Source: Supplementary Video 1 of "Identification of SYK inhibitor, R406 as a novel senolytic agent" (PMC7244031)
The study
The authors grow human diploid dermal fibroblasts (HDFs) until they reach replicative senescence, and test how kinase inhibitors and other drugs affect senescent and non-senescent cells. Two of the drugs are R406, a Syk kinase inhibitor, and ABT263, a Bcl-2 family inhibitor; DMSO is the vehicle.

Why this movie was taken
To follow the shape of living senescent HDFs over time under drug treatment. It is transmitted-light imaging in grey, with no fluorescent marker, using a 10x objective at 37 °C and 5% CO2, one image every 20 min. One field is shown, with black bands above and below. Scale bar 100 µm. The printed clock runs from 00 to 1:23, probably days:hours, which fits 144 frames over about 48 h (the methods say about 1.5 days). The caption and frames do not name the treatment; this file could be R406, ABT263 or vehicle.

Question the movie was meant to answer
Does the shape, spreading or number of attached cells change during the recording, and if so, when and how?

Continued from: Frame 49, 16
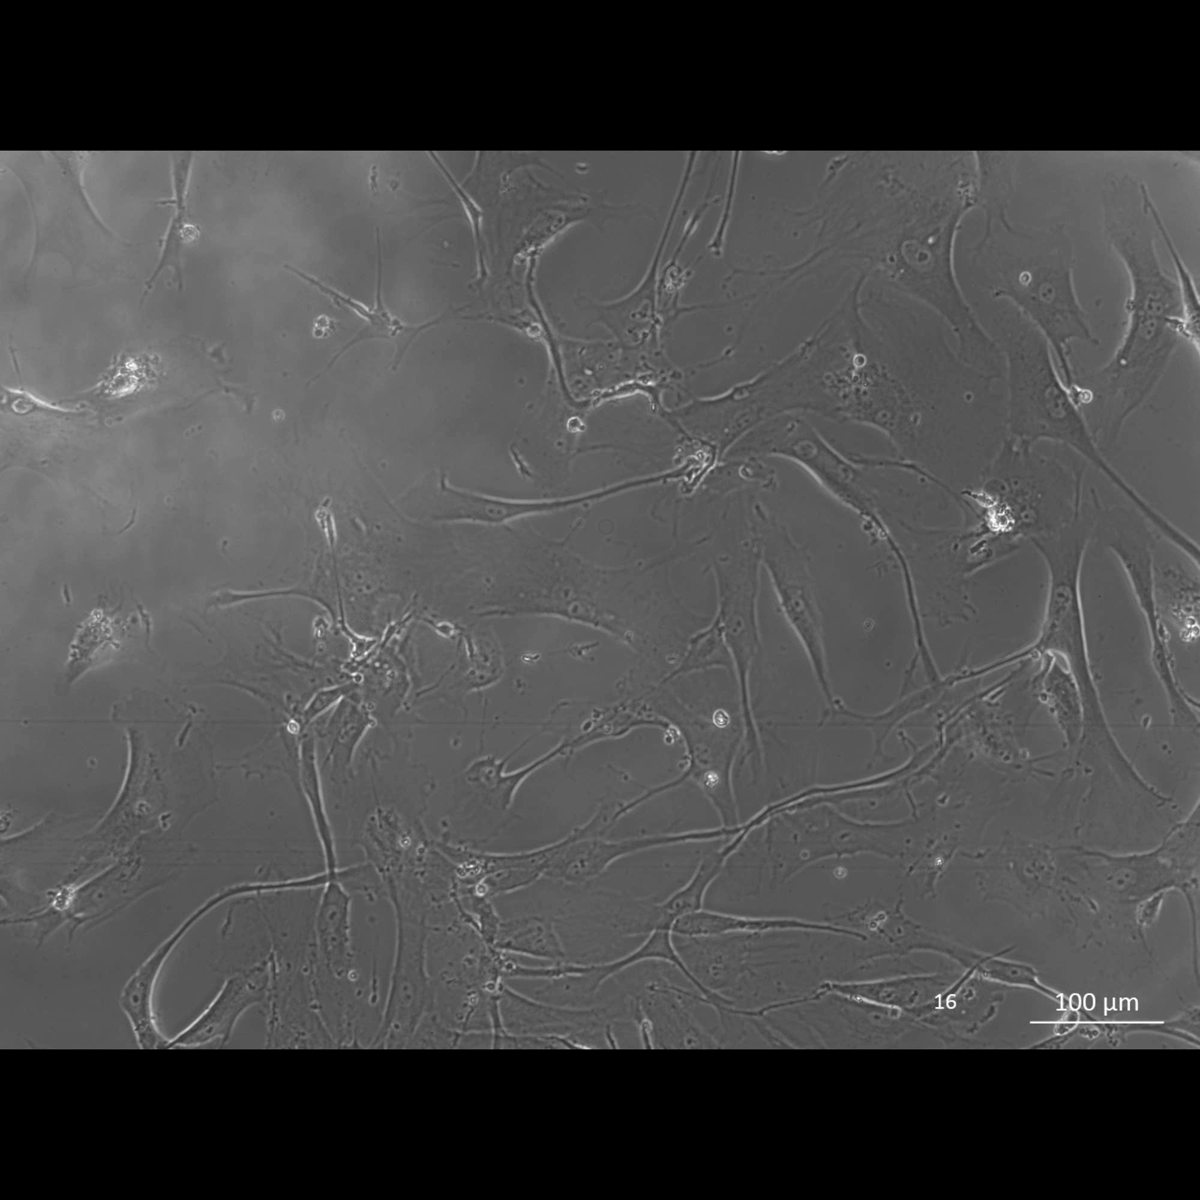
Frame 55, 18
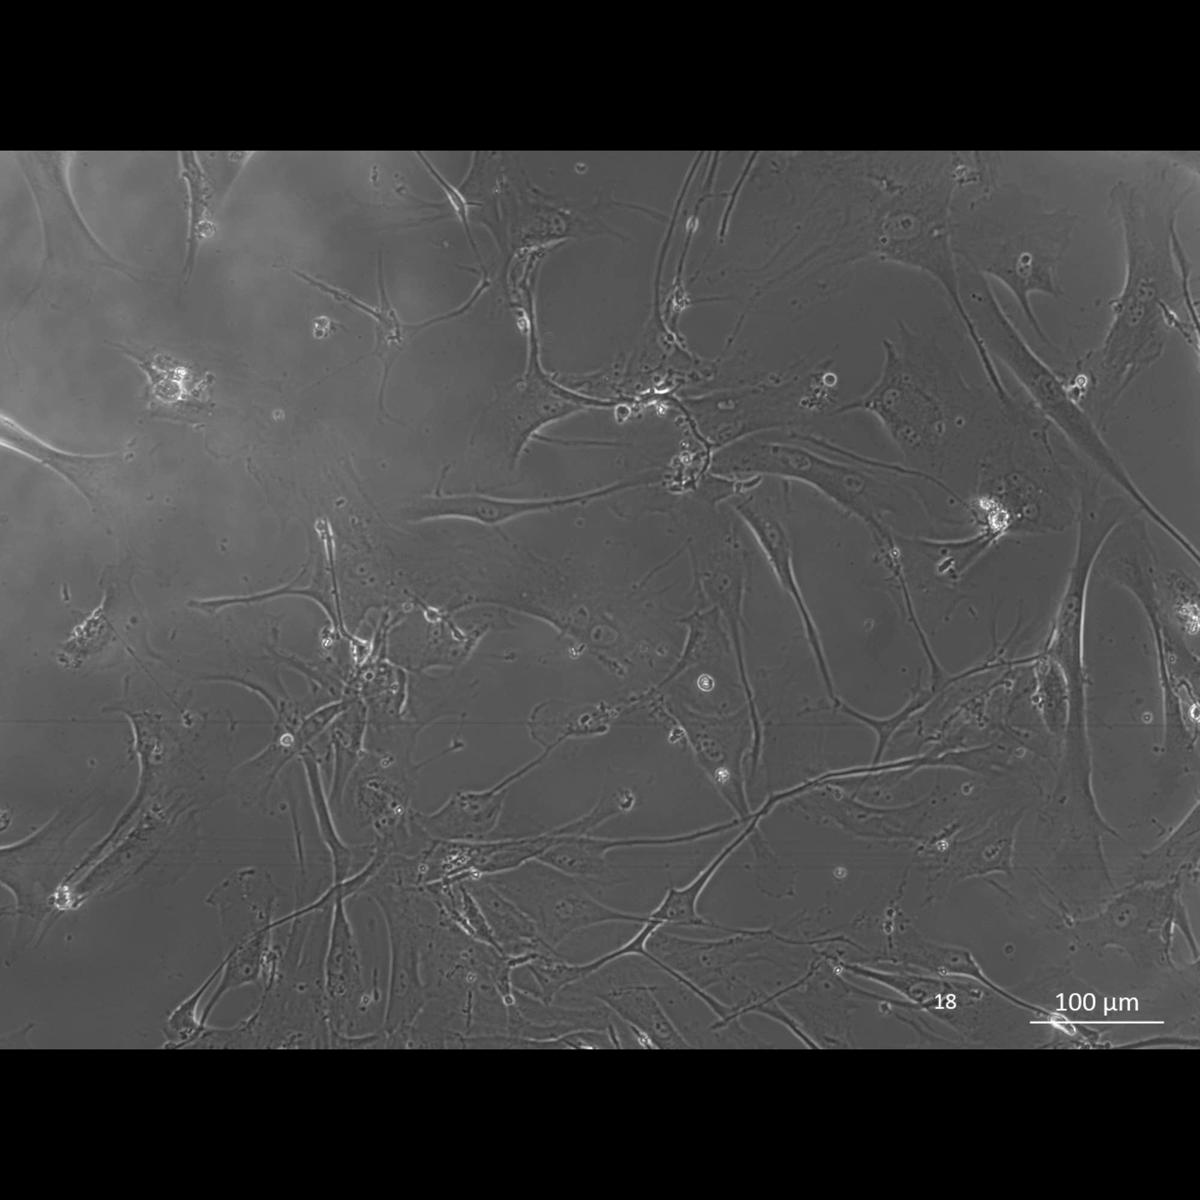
Tension keeps reshaping the fibroblasts, and attached cells still recover or move instead of detaching together. The long process curving through the lower-left group straightens over about 40 min, then thins and shortens as its cell body recoils to the lower border. Probably adhesions along the curve gave way, letting actomyosin pull it onto the shorter path. The spindle at the left edge carries its body, with a bright-rimmed oval inclusion, out of the field, leaving a broad, concave-sided lamella attached behind; this is migration, not loss.

The granular cell bearing the sphere shifts inward and compacts again. Rounded, bright outlines reappear among its granules, so the earlier fading need not mean the sphere flattened or was engulfed. The compact granular cell below gains a thin process toward its neighbour, but stays mostly contracted. Near the top centre, a thick cell opens a flat, concave lamella.

At right, the refractile granular body persists beside a spread region with a nucleus-like outline, so it may be debris or dense granules on a living cell. I see no clear blebbing.

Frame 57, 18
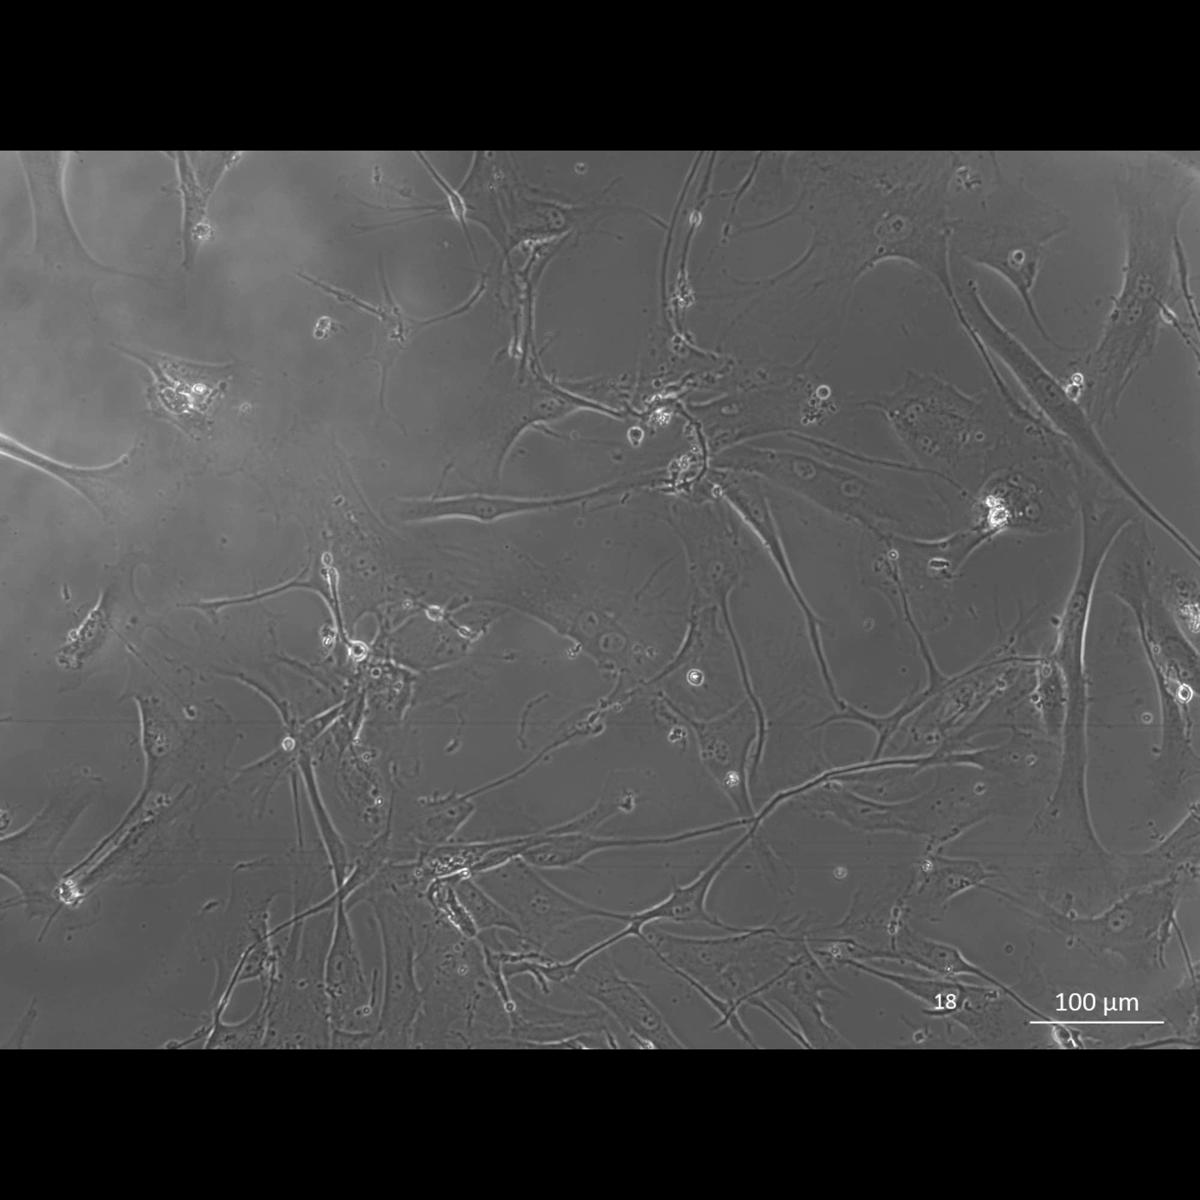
Contraction and spreading continue side by side over these 40 min, with each fibroblast shifting its balance locally. The granular cell carrying the spheres reverses its last compaction: it flattens and stretches a thin lamella between pointed corners, so its adhesions can take load again. The bright bodies still sit over its centre, neither shed nor clearly absorbed.

The broad fibroblast at upper right does the opposite. Its flat, fibre-fringed margin draws back into deep concave arcs, probably because peripheral adhesions let go while a few anchored points held. In the centre, a small cell thins into a spindle, and a faint curved trace persists at its former rounded edge, perhaps retraction fibres or membrane left on the dish. At the lower left edge, a bowed, looped process pulls taut.

Beside the refractile body at right, a rounded flat margin and nucleus are now clearer, supporting dense material on a living cell. No cell visibly dies or detaches.

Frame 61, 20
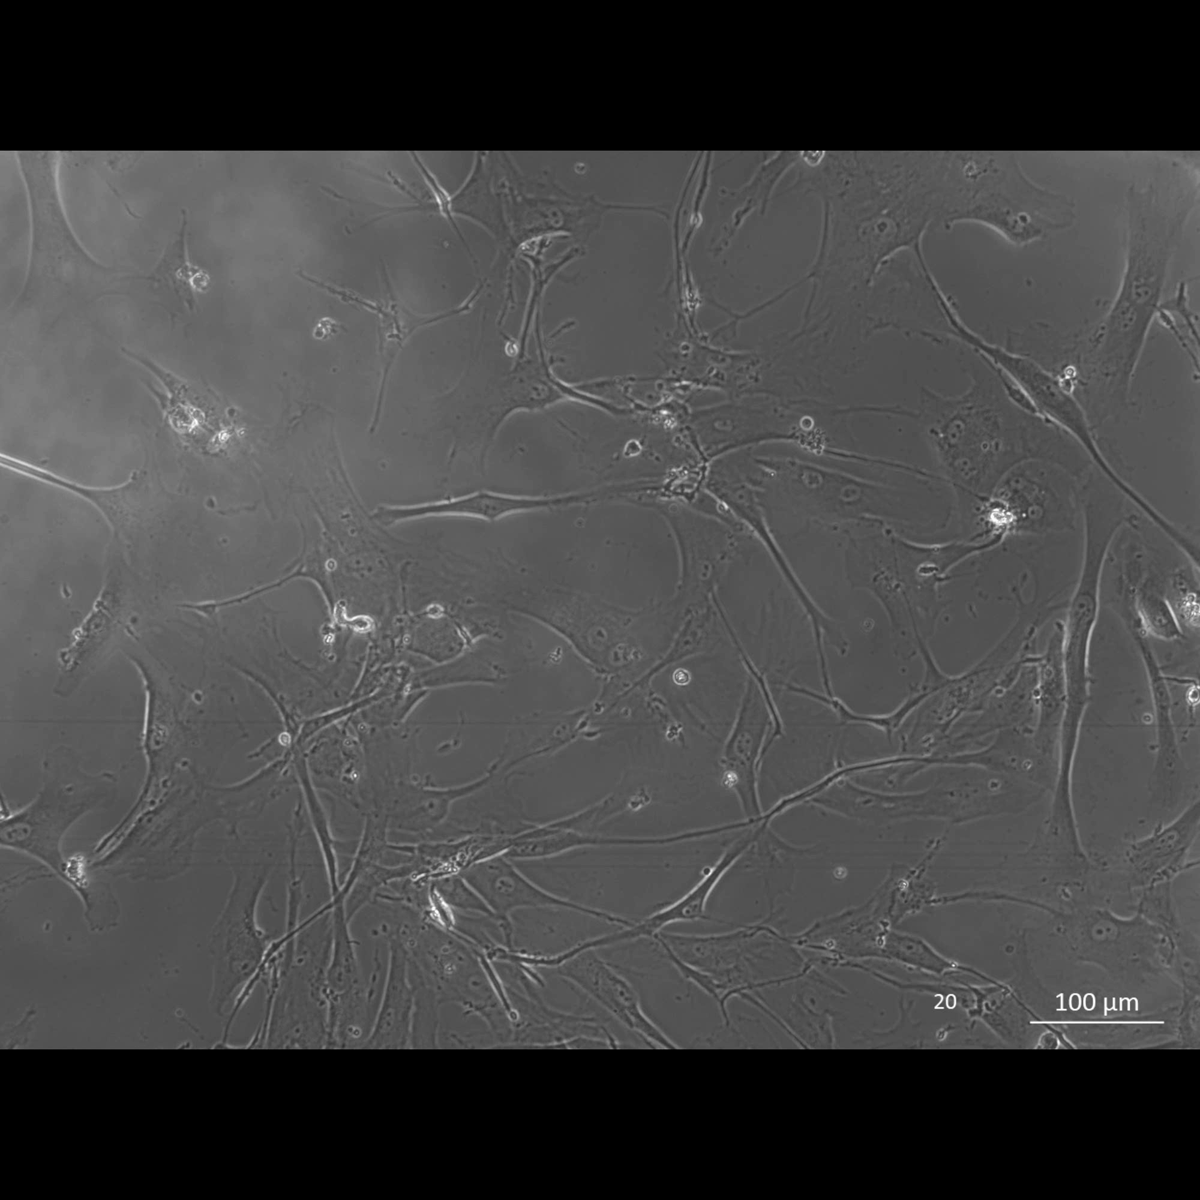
Adhesion failure at single sites again sets the pace, and the released fibroblasts stay attached and keep moving. The small fibroblast beside the long spindle at upper right holds its trailing tail for only about 20 min, then loses it within the next 20 min and rounds its rear into a crescent with a smooth concave edge, as expected if actomyosin pulls in a rear whose adhesions have failed. The spindle itself thickens around its middle while its upper end thins to a strand, so tension is redistributing along its length.

At the top left, a cell hanging from the border pulls into the field as a small, compact body, probably by recoil. In the left-central cluster, a refractile strand shortens and buckles into a loop, suggesting that it lost tension at one end.

The granular cell narrows as its bright bodies separate into two groups, one carried to its margin. They are therefore distinct cargoes, though whether they lie on or inside the cell is unclear. I see no clear blebbing or net loss.

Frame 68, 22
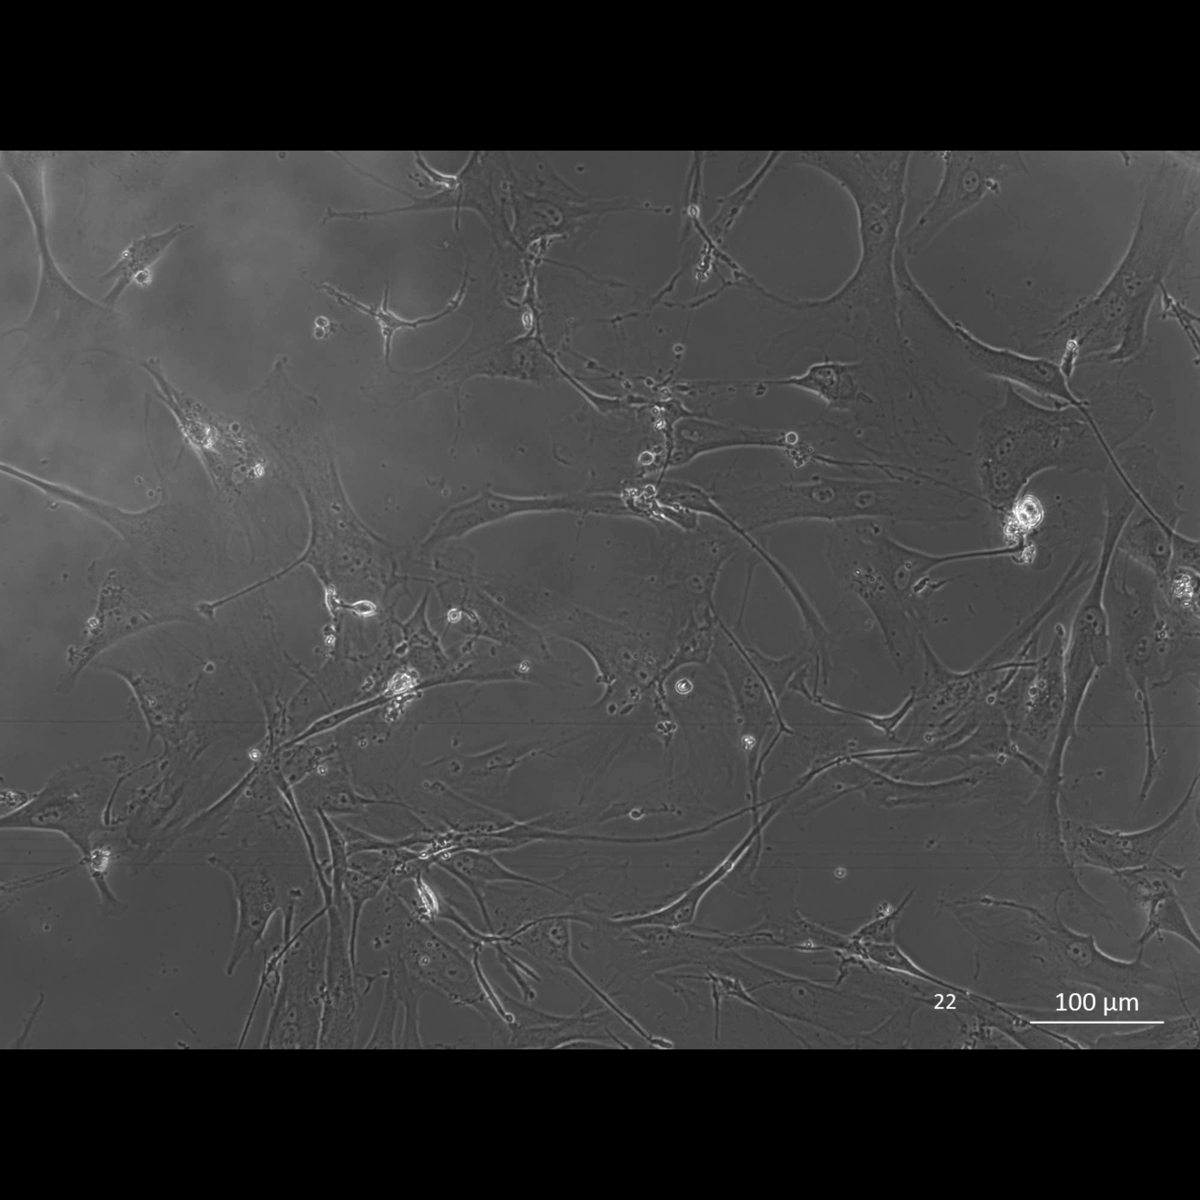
Two fibroblasts now round up, at least one of them with blebbing, while their neighbours go on remodelling. In the left-central cluster, a flat granular cell shrinks within 20 min into a compact body studded with small bright blebs, and fragments trail from it 20 min later. This looks like apoptosis. However, abrupt rounding can also store spare membrane as bleb-like bulges [PMC4807848], so blebs alone do not settle it. At right, bright bodies gather beside the nucleus of the cell carrying the dense granular material over about 40 min. In the last 20 min a refractile sphere, roughly 20 µm across, replaces its spread area, with a clear, thin-walled bubble beside an adjoining lobe. Its apparent re-spreading was therefore not sustained. Neither body has detached; only later re-spreading or loss can decide.

Elsewhere, adhesion still recovers. The small body that recoiled from the top-left border flattens into a spindle with its bright bodies attached, and the bowed lower-left cell spreads thin. The broad upper-right fibroblast instead draws its side into a smooth, deep arc, consistent with actomyosin tension held between anchored points. I see no coordinated detachment.

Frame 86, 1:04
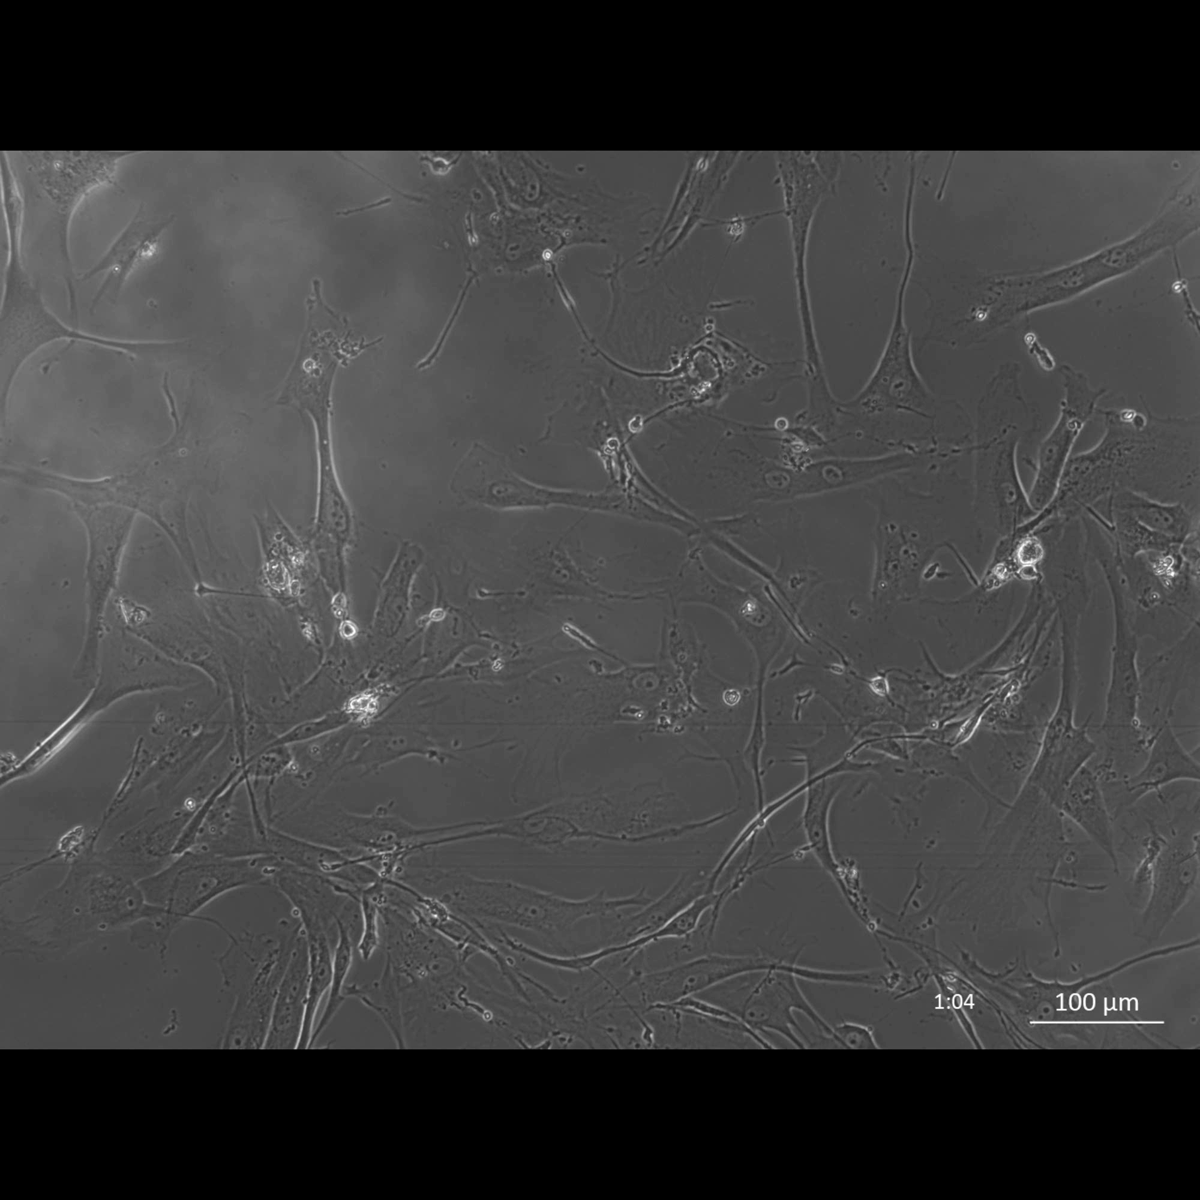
The two bodies that rounded by clock 22 neither detach nor re-spread in about 6 h. That is longer than the earlier recoveries (80 min to 3 h), so simple recoil now seems less likely. The left-central body, which blebbed as it shrank, remains a dense cluster with fragments beside it, and the right-hand sphere, smooth at first, turns lumpy by about 1:02. Both are probably dying or dead but still held by neighbours.

Living fibroblasts around them keep converting broad sheets into spindles. The large upper-left fibroblast narrows around its nucleus while it pushes a front upward. That front reaches a pair of free bright bodies at about 1:01 and draws them roughly 30 µm back toward the cell, so living cells pick up loose material, though capture at the surface and engulfment look alike here. Its lateral thread keeps a fixed anchor throughout, consistent with a durable adhesion. The granular cell meanwhile moves alongside, compacts late and carries its bright cargo with it. At the lower left, a cell extends inward, leaves its adjoining bright body behind, and ends as a taut, refractile band with a fan-shaped front, probably under high actomyosin tension. Other cells stay spread, without synchronous detachment.

